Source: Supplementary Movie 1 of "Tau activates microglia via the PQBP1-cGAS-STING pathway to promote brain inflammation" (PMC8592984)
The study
The authors examine how microglia, the immune cells of the brain, respond to tau protein coming from outside the cell, and whether the protein PQBP1 plays a part. They use mouse primary microglia in culture and mouse brains.

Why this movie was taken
It is part of the live imaging of tau added to normal primary mouse microglia (no PQBP1 depletion). Cells were transfected to express PQBP1-EGFP (green). Non-polymerized (monomer) human Tau 410, a 3R form of tau labelled with TAMRA (red), was added to the medium at 0 h on the printed clock; negative times are before addition. Overlap of green and red appears yellow to orange. Single panel: colours laid over a grey transmitted-light view, laser-scanning microscope, x60, one image every 15 min for about 42 h (clock from -17 h 42 min to 24 h 26 min). No scale bar is visible in the frames supplied. Not every cell need express PQBP1-EGFP.

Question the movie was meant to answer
Where are PQBP1 and the added tau in living microglia, and does their distribution change over time?

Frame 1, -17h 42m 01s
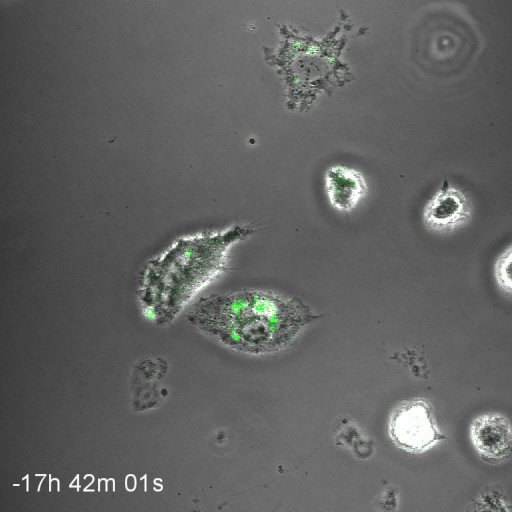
These are primary microglia, the brain's resident phagocytes, which survey their surroundings with motile processes, engulf material and carry it into endosomes and lysosomes. PQBP1 is known from other work in both nucleus and cytoplasm: it is linked to transcription and splicing, associates with cytoplasmic RNA granules, and helps the DNA sensor cGAS detect retroviral DNA (PMC11360342). The experiment asks whether tau arriving from outside reaches the same part of the cell as PQBP1, and whether either protein then moves.

Tau is still almost 18 hours away, so this is the baseline, and no TAMRA signal is visible. The spindle-shaped cell holds PQBP1-EGFP in several bright patches clustered around its nucleus, recognisable by its dark nucleolus-like bodies, rather than filling it. The study assigns such dots to the endoplasmic reticulum; without an organelle marker they could also be RNA granules, vesicles or overexpression clumps, and autofluorescent lysosomes could contribute. Its neighbour is polarised, with fine filopodia or retraction fibres at its narrow end and only a few EGFP spots. A flat, ragged, granular cell carries small spots too, while several rounded, refractile cells are weakly attached, stressed or possibly dying, and show little or no EGFP. Expression therefore varies between cells, and PQBP1-EGFP is already punctate before any tau is added.

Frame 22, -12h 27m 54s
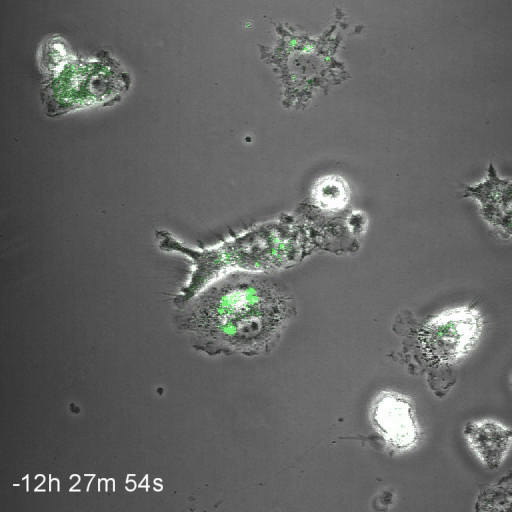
Before tau arrives, the microglia are already crawling, changing shape and probing their surroundings. The polarised cell first spreads, throws out a broad, thin lamella, then narrows into a long body. Its leading end now touches a small rounded cell, while forked processes and fine fibres remain at the other end, as expected from actin-driven protrusion and slower detachment. Its neighbour loses its pointed tips and flattens, yet its PQBP1-EGFP patches stay beside the nucleus; the crawling cell's spots are redistributed through its body.

Scavenging is probably active too. A bright rounded cell extended a process to nearby debris, which then disappeared, though engulfment itself is not resolved. Another cell now spreads a lamella beside a second debris patch, which stays intact. Rounded cells therefore need not be dying, as I suggested earlier, since some move and re-spread. The ragged cell is the one that stays inert, so it may be dead and its spots partly autofluorescent. No TAMRA is visible, making this motility and PQBP1 clustering tau-independent.

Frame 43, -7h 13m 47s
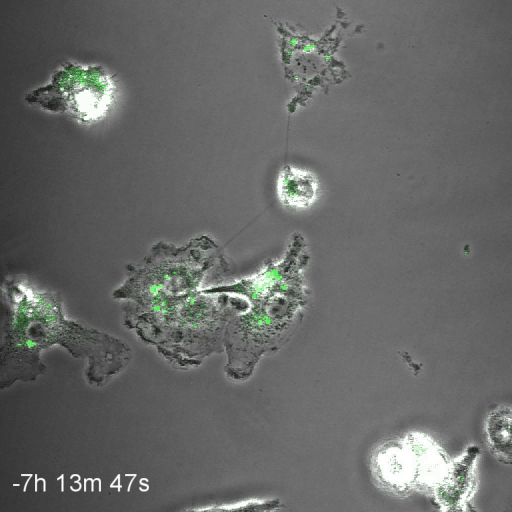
The microglia keep patrolling and scavenging without tau. The crawling cell leaves its neighbour, overlaps one flank of the ragged cell and stays against it for about 1.5 hours (-11h 43m to -10h 13m), then returns and slides over its neighbour. A small particle in its path is gone once it has passed, which suggests phagocytosis. The ragged cell is left with a drawn-out tip tethered by a fine strand and an outline about a tenth smaller. It neither crawls nor re-spreads, so it was probably pulled and nibbled passively, supporting the idea that it is dead. The strand now meets the small rounded cell, with another segment continuing to the crawler; it could be a stretched membrane tether or a retraction fibre.

The cell that spread beside the second debris patch left it behind. Another rounded cell later passed over it, and the patch is now smaller, consistent with partial uptake.

PQBP1-EGFP patches rearrange around the neighbour's nucleus but stay cytoplasmic as it changes shape; the nucleus remains dark. No TAMRA is visible.

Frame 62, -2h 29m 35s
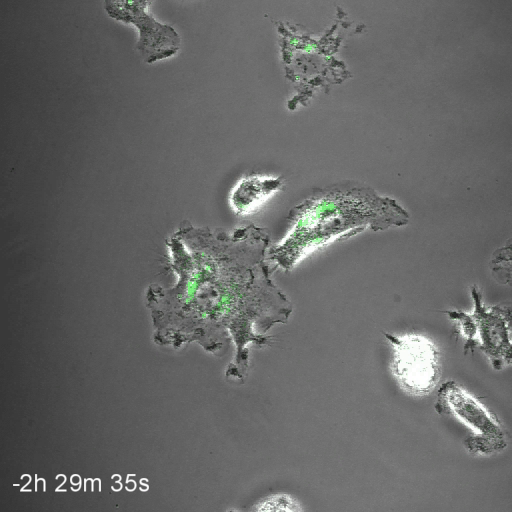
The microglia go on moving and changing shape in the last hours before tau, and two of them exchange roles. The tether breaks or is withdrawn by -6h 44m, and the ragged cell then keeps its outline, further support for it being dead. The earlier crawler spreads into a broad, flat cell that stays nearly in place. Its once stationary, EGFP-rich neighbour remains in contact for hours, draws up into a compact body with fine fibres at its free edge, probably filopodia or retraction fibres, then elongates and becomes the new crawler, leaving only its narrow rear touching, as expected if actin-driven protrusion outruns adhesion. The small rounded cell, long inactive, becomes polarised and shifts toward the flat cell, so it is alive.

A granule-packed cell stretched past the second debris patch and withdrew without taking it. A bright rounded cell now sits over that spot, so uptake cannot be told from concealment.

PQBP1-EGFP gathers into tighter perinuclear clusters in both partners, with the nuclei still dark, possibly because vesicles, ER or assemblies are repositioned as the cells reshape. No TAMRA is visible, so this rearrangement needs no added tau.

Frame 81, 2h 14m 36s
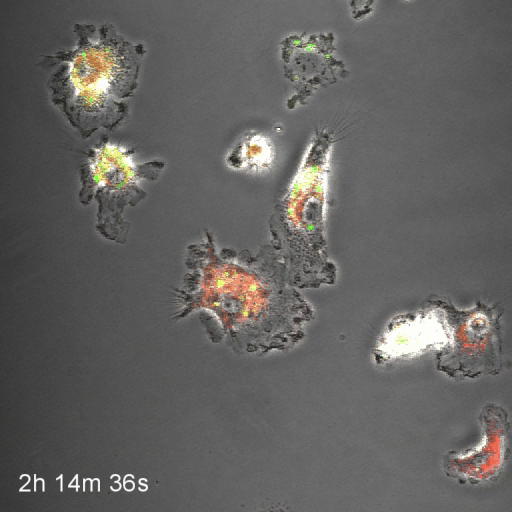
The living microglia are now taking up tau and gathering it around their nuclei. TAMRA first shows as faint perinuclear signal 30-45 minutes after addition and is clear by 1.5 hours; the flat cell's total rises about sevenfold from 45 minutes to 2h 15m. Lamellae and nuclei stay mostly dark, so tau is being concentrated inside, probably by endocytosis or macropinocytosis and delivery to late endosomes and lysosomes; microglia elsewhere clear internalised tau through lysosomes (PMC12262714). The ragged cell gains only a trace, less than a tenth of the flat cell's mean and partly on its EGFP spots, which supports it being dead, with mostly active uptake and slight passive binding.

The flat cell's PQBP1-EGFP spots are still nearly tau-free at 1 hour, but most lie within tau by 2h 14m; the crawler keeps more separate patches. Overlap at this resolution shows proximity, not binding. One cell with little visible EGFP is among the most tau-rich, so abundant tagged PQBP1 is not needed for uptake.

Scavenging continues. The second debris patch is gone when the bright cell moves off about an hour before tau, and the ragged cell loses arms along one side after another microglial cell covers it at 1 hour. The crawler, which first reaches it 45 minutes before tau, has now rejoined the flat cell.

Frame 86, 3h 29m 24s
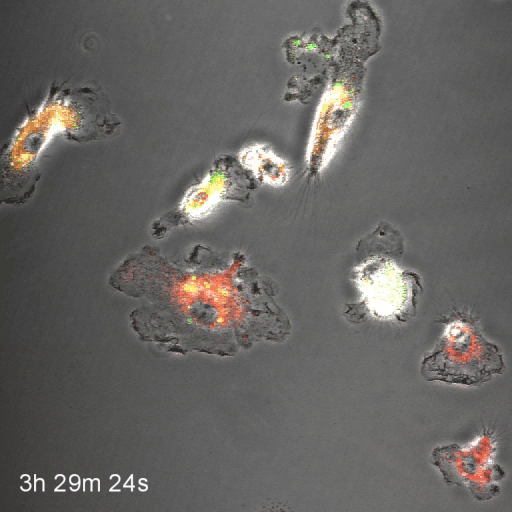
The microglia are now building up a perinuclear store of tau while still crawling fast. TAMRA in the flat cell has grown by about a third since 2h 14m; it forms a clear ring around one nucleus and dense patches in others, and the nuclei stay dark, so tau probably continues to be delivered to late endosomes or lysosomes. The flat cell now also shows faint TAMRA in one broad lamella, perhaps newly formed endosomes on their way inward. In this cell about nine-tenths of the bright PQBP1-EGFP area lies within the tau-rich region; in the crawler it is nearer three-quarters. Sharing of compartments is therefore partial. Two tau-loaded cells show almost no EGFP, again separating uptake from tagged PQBP1.

Tau loading does not stop patrol. The crawler repeatedly swaps its lamella from one end to the other, probably as its actin-driven front re-forms, and finally reaches over the ragged cell. Another microglial cell visits that cell and returns to the small rounded cell. The ragged cell stays at its faint trace of TAMRA while living cells load up, strengthening the case that it is dead.

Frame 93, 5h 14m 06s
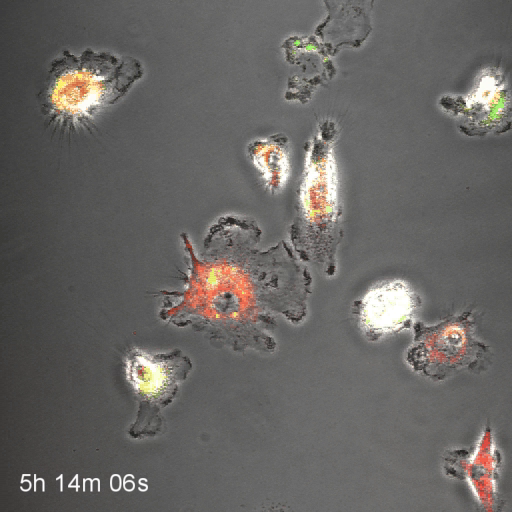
The microglia keep their tau store close to the nucleus while the cell body and lamellae reshape around it. TAMRA fills the flat cell's central cytoplasm more evenly, stops at the dark nucleus, and extends into drawn-out processes as neighbouring lamellae retract; newly spread lamellae stay almost tau-free. This fits vesicles held in the thicker cell body, probably by microtubule-based transport. Practically all the flat cell's PQBP1-EGFP spots now lie within the tau-rich region, but the crawler's spots repeatedly separate from and rejoin its tau, so overlap remains partial. A newly arrived cell has a large PQBP1-EGFP patch, about half of it clear of tau.

The crawler flips its lamella between ends every 15–30 minutes, revisits the ragged cell and ends touching the flat cell. The small rounded cell's former neighbour leaves, passes close to the orange-loaded microglial cell, then travels on around the flat cell to its far side. In this traveller a PQBP1-EGFP patch stands apart from tau as the cell stretches at 4h 59m, and the two overlap broadly once it shortens at 5h 14m. The ragged cell keeps its core, with only faint TAMRA, despite these contacts.

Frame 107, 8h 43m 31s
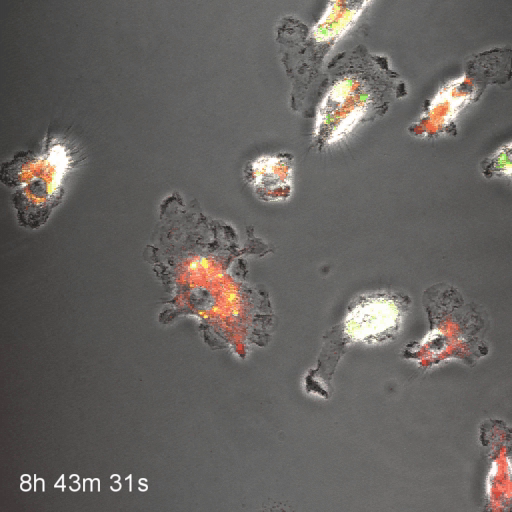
The microglia appear to have cleared the ragged cell, the clearest sign yet of scavenging on this scale. At 5h 14m another microglial cell's lamella touches it; half an hour later that cell's elongated body lies across the site, and by 6h 29m the site is empty. Engulfment, perhaps piecemeal, is likely, but the corpse could also have been dislodged or dragged off, and no phagosome is resolved.

The crawler withdraws from the flat cell, briefly touches the small rounded cell, then works near the cleared site, still reversing its lamella. The small rounded cell's former neighbour leaves the field, while a tau-rich cell with little visible EGFP enters.

Tau shows no clear further rise and stays around dark nuclei, so uptake may be nearing balance with degradation or recycling. The flat cell's PQBP1-EGFP spots remain discrete within its tau-rich cytoplasm, while the crawler keeps separate spots. Shared territory thus persists without complete merging, even as the cells reshape.

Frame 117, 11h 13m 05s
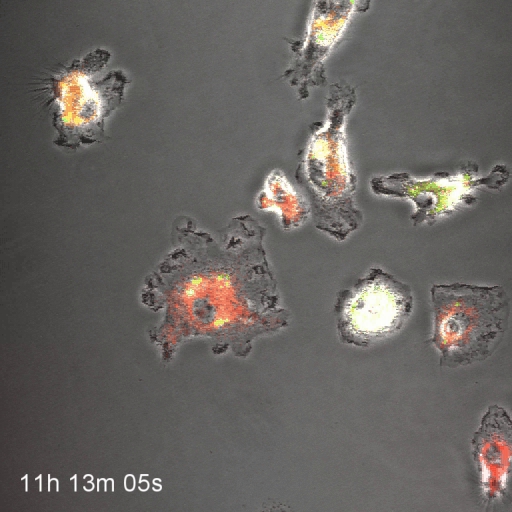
The microglia now hold their tau load rather than visibly adding to it, and keep it near the nucleus while their edges remodel. The flat cell casts lamellae in one direction after another, fanning out broadly by 9h 58m, yet barely travels. TAMRA stays in its central cytoplasm and drawn-out processes, with PQBP1-EGFP spots regrouping around the dark nucleus inside that territory. Probably actin drives the edge while microtubules hold tau-bearing endosomes and lysosomes centrally.

The crawler moves toward the small rounded cell behind a new lamella, trailing retraction fibres. Its separate PQBP1 spots shift to the other side of the cell within 15 minutes, then become fewer; they may have merged, dispersed or left focus. The small cell alternates between round and elongated, its tau packed beside the nucleus.

An entering microglial cell has extensive perinuclear PQBP1-EGFP. Only its EGFP-rich edge is in view at first, but from about 9h 43m TAMRA of similar strength is mixed through most of that region, easy to miss beside such bright EGFP. With tau-rich, EGFP-poor cells nearby, tagged PQBP1 level still does not predict tau load.

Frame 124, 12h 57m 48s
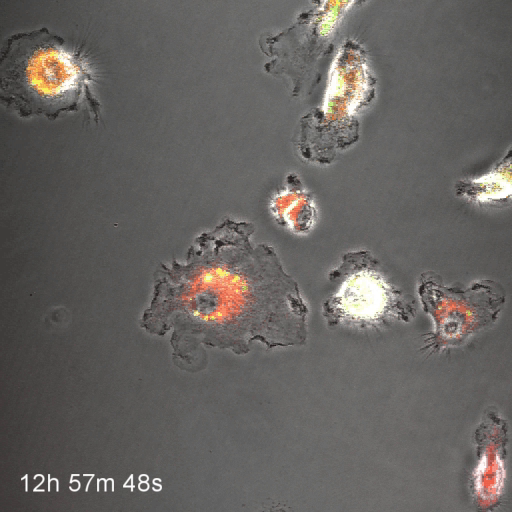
The microglia keep their tau load while polarity and organelle position change quickly. The flat cell's TAMRA leaves its drawn-out processes within 15 minutes and stays gathered beside the dark nucleus as new lamellae spread, supporting central retention of endosomes and lysosomes. Its PQBP1-EGFP spots form arcs in this territory and remain mixed with tau, although vesicles stacked in depth could look the same.

The crawler reverses away from the small rounded cell, leaving long retraction fibres, returns to touch it, then retreats again before casting another lamella toward it. Its large PQBP1-EGFP patch sits beside the tau until 12h 13m, then is replaced by smaller spots among the tau as the cell elongates; dispersal or changed focus could explain this.

The orange-loaded cell's store alternates between a perinuclear ring and a crescent, probably as the nucleus shifts. The PQBP1-rich cell repeatedly leaves and returns, carrying tau mixed with its EGFP whenever it is in full view.

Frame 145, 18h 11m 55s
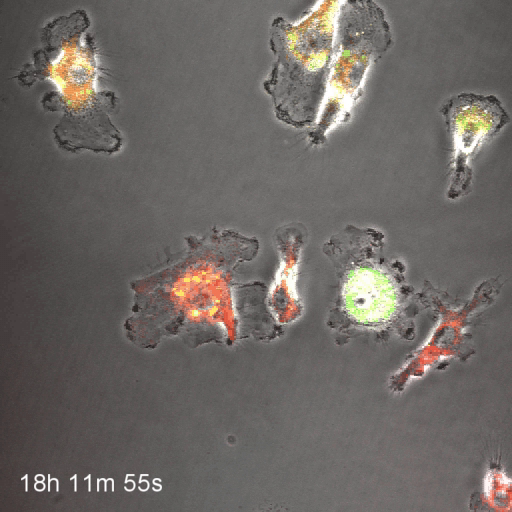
The microglia still carry their tau load, but its shape follows the cell: the store spreads when the cytoplasm stretches and gathers when it rounds up. The flat cell holds TAMRA as a compact ring around its nucleus at 17h 12m, then partly in a tapering process an hour later, while PQBP1-EGFP spots persist within this territory. The nearby tau-rich, EGFP-poor cell becomes long and branched, with TAMRA along its arms. Tau-bearing vesicles are probably carried with thick cytoplasm or moved on microtubules; nuclei remain dark.

The small rounded cell, almost stationary for hours, meets the flat cell's lamella at 17h 12m, then elongates and slips alongside it. The crawler twice extends toward the small cell, then retreats to lie against another microglial cell. Its separate PQBP1-EGFP patches reappear, favouring focus changes or reversible clustering over lasting dispersal.

The PQBP1-rich cell, back in the field opposite the orange-loaded cell, still shows mixed PQBP1-EGFP and tau around its nucleus. The granule-packed cell, whose bright refractile body hides much of the fluorescence, shows strong EGFP-channel signal, possibly partly autofluorescence, mixed with TAMRA well below the flat cell's. That TAMRA was absent before addition, so this cell has probably taken up tau too.

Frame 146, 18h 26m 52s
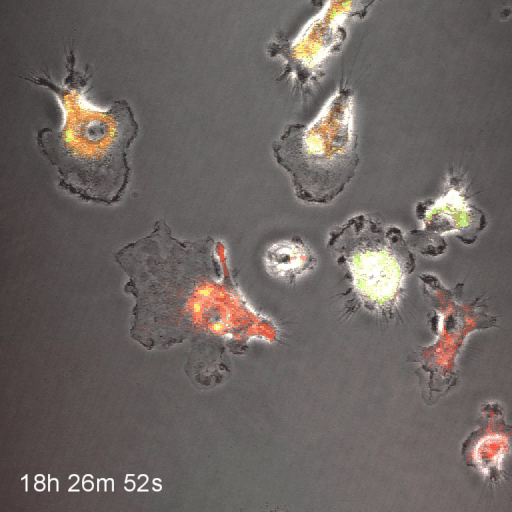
The microglia repolarise within this single 15-minute step, and their perinuclear tau store travels with them. The orange-loaded cell advances about a body length behind a broad, nearly tau-free lamella, leaving forked retraction fibres, and its TAMRA closes into a ring around the dark nucleus. The two cells lying together separate as one, apparently the crawler, drives a lamella forward. The PQBP1-rich cell also shifts its body along its extended process, ending close to the granule-packed cell.

The flat cell withdraws its lamella from the small rounded cell and spreads in the opposite direction. Its TAMRA follows thick cytoplasm into two drawn-out arms, while PQBP1-EGFP spots remain near the nucleus within tau-rich territory, so vesicles are probably carried passively as actin reshapes the edge.

The small cell rounds up, probably by losing adhesion. Its TAMRA shrinks to a few spots, but refractile glare and lost focus are likelier than tau release in so short a time.

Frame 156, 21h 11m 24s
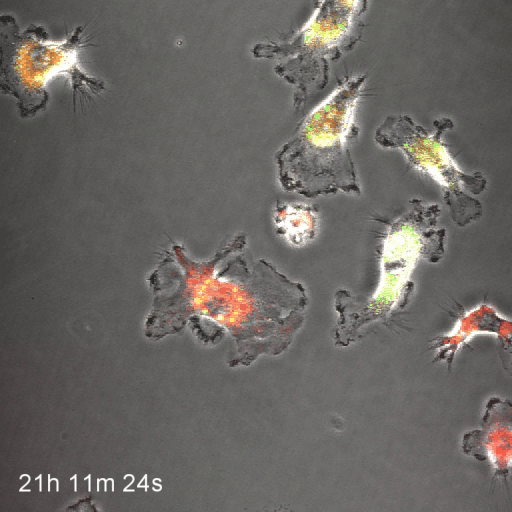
The microglia keep their tau load while switching front and rear, so polarity is far less stable than the perinuclear store. The crawler reverses its lamella toward its neighbour by 20h 26m and flips back within 15 minutes, with discrete PQBP1-EGFP spots again visible beside a patch that overlaps tau. The flat cell re-forms its broad lamella on the opposite side between the same two frames. Most of its TAMRA stays near the nucleus and in a trailing arm, but faint specks enter the new lamella, perhaps peripheral endosomes.

The small cell regains clear TAMRA when it elongates by 18h 56m and shows a perinuclear ring at 19h 56m, confirming that its earlier loss was optical. The PQBP1-rich cell shows mixed tau and EGFP most clearly when it flattens or stretches, because rounding glare hides both. The granule-packed cell elongates, its EGFP-channel signal spreading to both sides of a dark nucleus with weaker TAMRA mixed in: tau loads remain unequal after 21 hours.

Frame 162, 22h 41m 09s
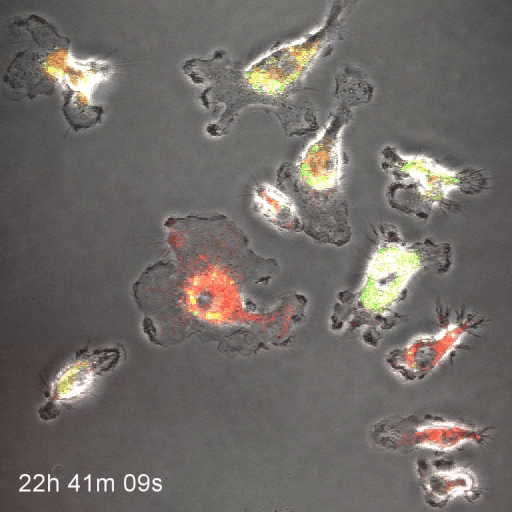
The microglia keep repolarising around a retained tau store, and some tau now lies clearly beyond the perinuclear zone. The flat cell packs most of its TAMRA into a compact rear as a lamella fans out at 21h 56m. By 22h 41m it has a dense ring around its dark nucleus, a loaded curved arm and scattered specks in the broad lamella. Those specks are probably endosomes moving outward on microtubules or carried by cytoplasmic flow; PQBP1-EGFP spots stay mainly near the nucleus.

The crawler reverses its lamella repeatedly, then reaches the small cell while a long process tipped with a second, smaller lamella extends the other way. A ring in its lamella at 22h 26m, gone 15 minutes later, may be a circular ruffle or macropinocytic cup. Its discrete PQBP1-EGFP spots persist beside the tau.

A newcomer opposite the tau-rich, EGFP-poor cells carries closely mixed PQBP1-EGFP and tau. The granule-packed cell has a few TAMRA specks at its margin, in addition to the weaker tau signal masked by bright EGFP and refractile glare in its body.

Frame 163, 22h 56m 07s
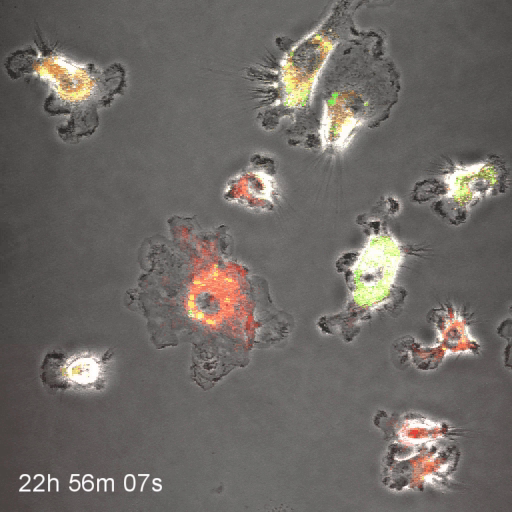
The crawler reverses direction again as its second front takes over. The small lamella at that end has grown into a broad fan, while the lamella that had reached the small cell is gone, leaving long, straight retraction fibres. Actin assembly probably shifted to the winning end while the opposite end contracted. The nucleus moves by roughly two of its own diameters, carrying the tau store with it; a discrete PQBP1-EGFP patch still sits at the tau's edge, so overlap remains partial.

The small cell draws away and rounds, its tau curving around the dark nucleus. The flat cell loses its curved arm, and TAMRA now fills a broader zone reaching another edge, as expected if vesicles follow thick cytoplasm. In the lowest EGFP-poor cell, flattening reveals more TAMRA, probably through better visibility rather than 15 minutes of uptake. The granule-packed cell keeps marginal tau specks besides the weaker tau signal mixed with EGFP in its body.

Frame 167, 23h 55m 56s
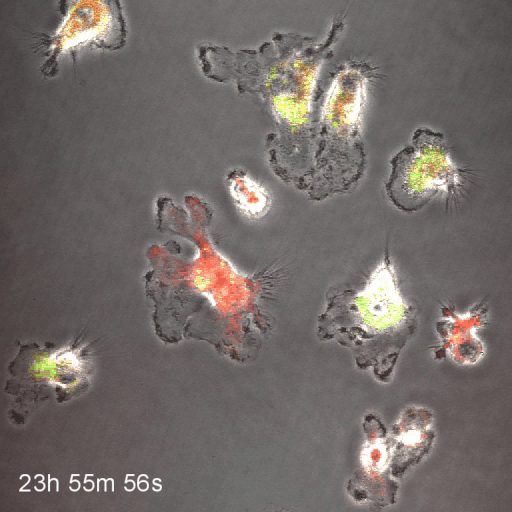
The crawler's polarity now flips back and forth without settling. The front that had just taken over is gone within 15 minutes: the lamella faces the small cell by 23h 11m, swings away at 23h 41m leaving straight retraction fibres, then returns. Probably two ends compete for actin assembly, with the loser's adhesions pulled off by contraction. The nucleus and tau store shift only modestly, with discrete PQBP1-EGFP patches beside the tau.

Flattening exposes how the two proteins are sorted elsewhere. The crawler's partner spreads by 23h 56m, with PQBP1-EGFP massed at one end of its perinuclear zone and tau mostly alongside the nucleus, overlapping only in part. The newcomer packs PQBP1-EGFP into a large patch at one side, and its tau is packed there too, so the two remain closely mixed.

The flat cell swings its lamella from side to side, then draws into a thick body whose forked arms carry TAMRA to their tips, so tau follows the cytoplasm. The two lowest EGFP-poor cells round up together and partly re-spread, their tau briefly reduced to bright cores, a shape or focus effect rather than loss.

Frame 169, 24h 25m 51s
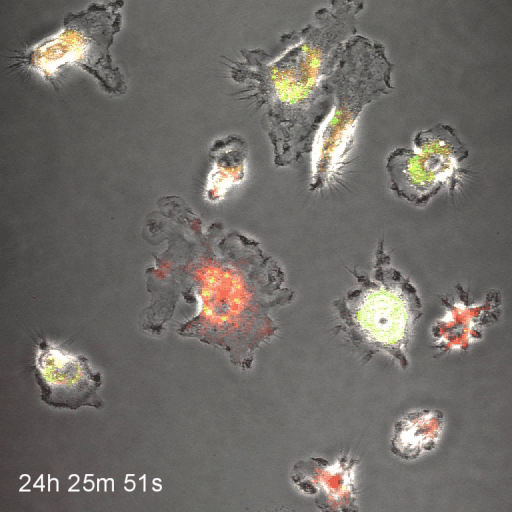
The microglia end the movie with tau held around dark nuclei while their leading edges keep swapping. The crawler first advances behind a broad fan toward the small cell's side, then within 15 minutes stretches out with its lamella at the opposite end and retraction fibres where the fan was. Discrete PQBP1-EGFP patches stay beside its tau throughout.

The flat cell gathers TAMRA into a rear with retraction fibres, then spreads almost all round. Tau resettles about its nucleus with PQBP1-EGFP spots inside that zone and faint specks outward, probably peripheral endosomes. The newcomer's large PQBP1-EGFP patch becomes a perinuclear arc as the cell re-spreads, so its clustering looks reversible, though focus may contribute. The PQBP1-rich cell flattens to show EGFP mainly on one side of its nucleus and overlapping tau on another.

The lowest two cells round up together, then separate, each keeping tau. After 24 hours, PQBP1-EGFP and tau share perinuclear cytoplasm, but overlap remains partial and variable; binding cannot be judged here.

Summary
Microglia crawl and probe with actin-driven lamellae, scavenge as they go, and carry internalised material toward the nucleus. From -17h 42m they were already motile, with PQBP1-EGFP in cytoplasmic spots and patches that shifted as the cells reshaped; before tau the first crawler settled into the flat cell and its EGFP-rich neighbour became the traveller. After tau was added, TAMRA appeared inside living cells by about 45 minutes, was clear by 1.5 hours and formed perinuclear patches or rings by 2h 14m–3h 29m, probably through endocytosis or macropinocytosis and delivery to late endosomes and lysosomes. The ragged, probably dead cell gained only a trace, favouring active uptake with slight passive binding. It lost edge material during earlier visits by other cells, and between 5h 14m and 6h 29m it vanished as another microglial cell crossed its site, probably cleared piece by piece. The flat cell's tau rose until about 3.5–5 hours, then held without clear trend to 24h 26m while lamellae formed, retracted and switched ends, sometimes within 15 minutes. Tau followed thick cytoplasm into arms, and specks, perhaps peripheral endosomes, entered the flat cell's lamella at 21h 11m.

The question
Partly answered. PQBP1-EGFP lies in cytoplasmic spots and patches, mostly near dark nuclei, before and after tau (-17h 42m, 2h 14m, 24h 26m). Tau goes from undetectable to a perinuclear cytoplasmic store and remains there, with some in processes and lamellae. Overlap develops over hours: the flat cell's PQBP1-EGFP spots are nearly tau-free at 1 hour, mostly within tau by 2h 14m, and practically all within it by 5h 14m. The crawler keeps some separate patches to the end, and other EGFP-rich cells show the two mixed. Cell shape and focus alter the overlap seen. PQBP1-EGFP also rearranged before tau, so I cannot attribute its later shifts to tau. Because tau fills the region that already held the spots, overlap need not mean recruitment; the movie cannot show binding, compartment identity or PQBP1's role in uptake.

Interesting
1. PQBP1-EGFP is hardly visible in nuclei, although PQBP1 is known in both nucleus and cytoplasm (PMC11360342). The study's two companion movies also show cytoplasmic, perinuclear EGFP before tau. The signal could be ER, as the study proposes, RNA granules, lysosomal turnover, overexpression or autofluorescence. I am confident of the pattern, not its cause. Untransfected and EGFP-only cells, endogenous PQBP1 staining and ER and lysosome markers would separate these.

2. Tau loads differ, and tagged PQBP1 does not predict them: several EGFP-poor cells are tau-rich, the PQBP1-rich cells also carry tau, and the granule-packed cell shows a weaker TAMRA signal that bright EGFP and refractile glare partly hide. I am moderately sure of the difference. Unmerged channels, per-cell measurements and a fluid-uptake tracer such as dextran would test it, alongside PQBP1 depletion.

3. Tau signal persists near the nucleus for about a day. This could mean slow degradation, balanced uptake and loss, or dye outlasting the protein. Persistence is clear; the plateau is measurable, but the brightest areas approach the display limit. Tau washout, lysosome inhibition and antibodies to different tau regions would distinguish these.

